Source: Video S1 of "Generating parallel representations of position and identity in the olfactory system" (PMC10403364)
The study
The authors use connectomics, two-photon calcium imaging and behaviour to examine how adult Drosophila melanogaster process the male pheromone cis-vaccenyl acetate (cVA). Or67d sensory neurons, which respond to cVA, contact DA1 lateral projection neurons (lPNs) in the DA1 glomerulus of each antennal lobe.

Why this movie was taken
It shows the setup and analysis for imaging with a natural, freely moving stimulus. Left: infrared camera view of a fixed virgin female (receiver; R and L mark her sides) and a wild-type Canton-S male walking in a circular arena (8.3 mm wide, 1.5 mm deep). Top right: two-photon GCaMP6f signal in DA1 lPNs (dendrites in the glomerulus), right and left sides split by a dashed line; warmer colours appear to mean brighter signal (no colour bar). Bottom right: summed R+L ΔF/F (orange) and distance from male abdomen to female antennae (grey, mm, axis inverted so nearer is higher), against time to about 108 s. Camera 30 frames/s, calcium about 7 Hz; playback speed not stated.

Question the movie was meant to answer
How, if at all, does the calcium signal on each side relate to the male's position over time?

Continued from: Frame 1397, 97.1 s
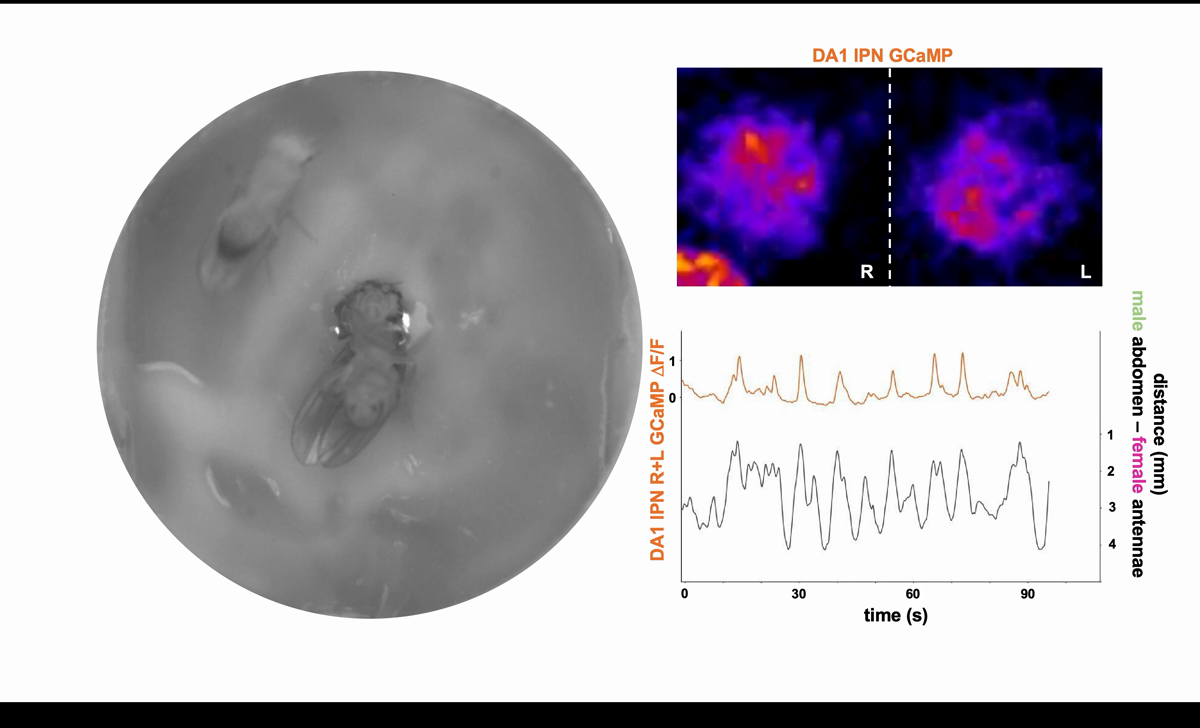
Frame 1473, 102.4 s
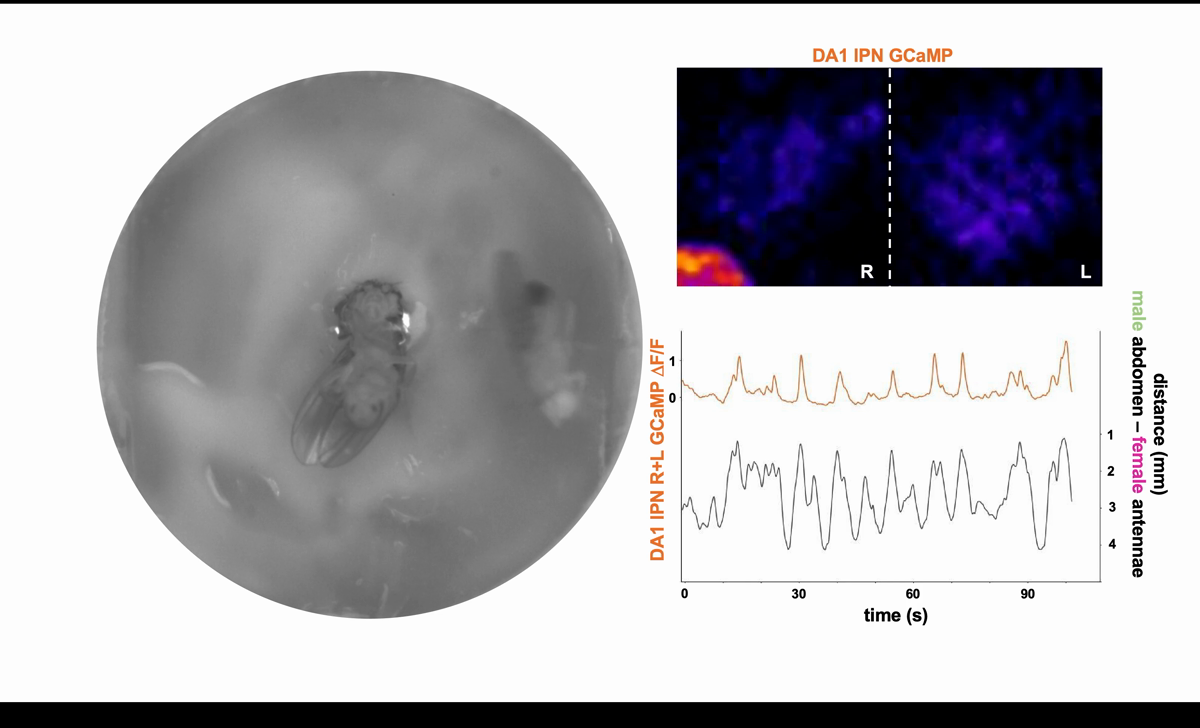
The female's DA1 lPNs hand activity between lobes four times as the male works around the front of her head, and together produce the largest summed response of the recording. The right-led onset first passes to the left as he crosses ahead to her left side, giving a summed peak of about 0.6, then ebbs. Left dendrites brighten again, more strongly, while his abdomen is front-left and the right are dim. Both sides are strong when he presses close ahead; the right then peaks as his abdomen lies front-right of her head, while the left weakens. The left becomes dominant once more as he swings back ahead of her, about half a second before he reaches her left. This order broadly fits a bias toward the lobe on his abdomen's side, and the left's quick recovery argues against lasting adaptation there; inhibition between lobes might sharpen the contrast.

Summed ΔF/F rises in steps to about 1.5 as distance shrinks to about 1.1 mm, the closest yet. Both lobes fall dark as he leaves down her left side, at about 2.8 mm, and the sum drops to about 0.2. The left is now dimmer than at 97.1 s before he arrived, so part of that resting glow was activity or a shift of the tissue.

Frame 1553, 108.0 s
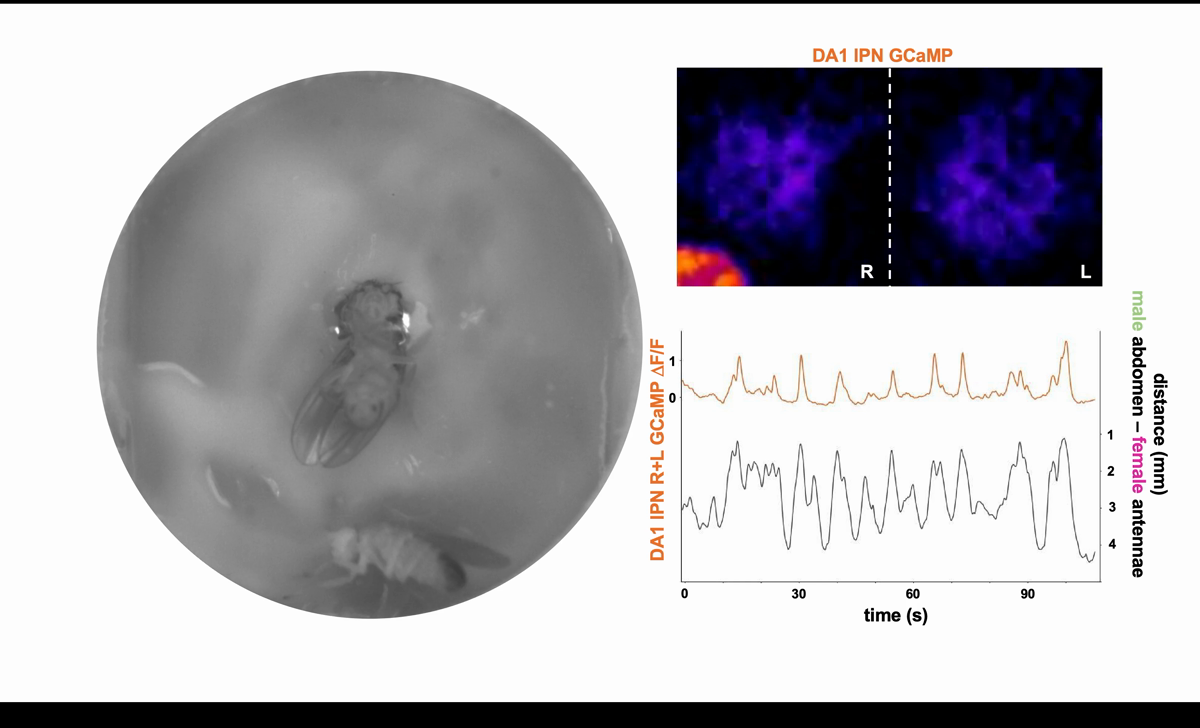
The female's DA1 lPNs return to rest on both sides as the male moves behind her and stays there. His abdomen reaches about 4.5 mm from her antennae, the farthest yet, and presumably delivers little cVA. Summed ΔF/F drops from about 0.2 to just below 0 within roughly a second and stays flat. The largest response thus leaves no slow tail, so lingering cVA is a weaker explanation for the slow opening decline.

Both glomeruli remain dimly visible at about equal brightness, and their brief brightenings are no larger than flicker. The left's resting glow is about a third lower than before the last responses, so the earlier excess was not a fixed baseline.

Across the recording, a close abdomen is usually needed for large summed responses but does not guarantee or sustain them. Strong bursts usually favour the lobe on his abdomen's side and pass from one lobe to the other as he crosses ahead of her. Stronger same-side drive or inhibition between lobes could produce this contrast; cVA transport and adaptation probably shape the exceptions.

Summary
The fixed female's DA1 lPNs act as a short-range, two-sided detector of the male. His abdomen presumably releases cVA, Or67d neurons in her antennae respond, and dendritic calcium rises in the DA1 glomerulus of each lobe. After an unexplained right-sided signal faded (0-10.3 s), brief bursts recurred, usually when his abdomen came close. Activity often passed from lobe to lobe as he crossed ahead of her: right to left at about 20, 28.9, 69, 76 and 97 s, left to right between 86.8 and 89.4 s. Other bursts were largely one-sided (right at 27 s and 35.9 s, with the left late and weak; left at 45 s). The largest response (summed ΔF/F about 1.5) came just before 102.4 s, with his abdomen about 1.1 mm away. By 108.0 s he was about 4.5 mm away and both sides were at rest. Times are frame labels; the plot clock runs about 5 s behind early on and catches up by the end.

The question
Partly answered. Each summed peak of 0.5 or more came with an abdomen within about 1.9 mm, and the signal fell to baseline at about 4 mm (35.4, 108.0 s). In roughly 80-90% of strongly one-sided frames the brighter lobe was on his abdomen's side. Most apparent exceptions, such as left bursts with his abdomen still slightly rightward (28.9, 91.9 s), vanish if the calcium view runs a few tenths of a second ahead of the arena view, which the plotted traces also suggest. Only the sum is plotted, distance is a flat projection in a chamber 1.5 mm deep, and side was judged from noisy images of one pair, without a cVA-free male.

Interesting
1. *The contrast between lobes is larger than crossed input predicts.* Sensory axons reach both lobes; same-side projection neurons are reported to respond only 30-50% more strongly (PMC6629933), and in female DA1 either antenna worked about equally (PMC12537010). Yet one lobe often stayed dark while the other fired, and sometimes dimmed below its resting level (right at 45 and 86.8 s, left at 90 s). Inhibition between lobes could do this, as could a one-sided stimulus; confidence is moderate. Deliver cVA to one antenna and silence candidate bilateral local neurons.

2. *Bursts seem to end before the male leaves.* Both sides collapsed within about 0.6 s while his abdomen looked near (36.7, 77.7 s; right only, 91.9 s). Brief cVA pulses, adaptation or inhibition could cause this, but so could the small timing offset between views: on the plot the signal falls after he starts to retreat. Confidence is low. Record both streams on one hardware clock and image Or67d axons with the lPNs.

3. *Distance does not set response size.* Approaches to about 1.8 mm gave summed ΔF/F from about 0.3 to 1.1, and about 1.5 mm gave 0.7 or 1.1. His movement, which surface he walks on, or her recovery from adaptation could matter. The mismatch is clear, its cause unknown. Move a cVA source along repeated paths at varied speeds and intervals while measuring airflow.

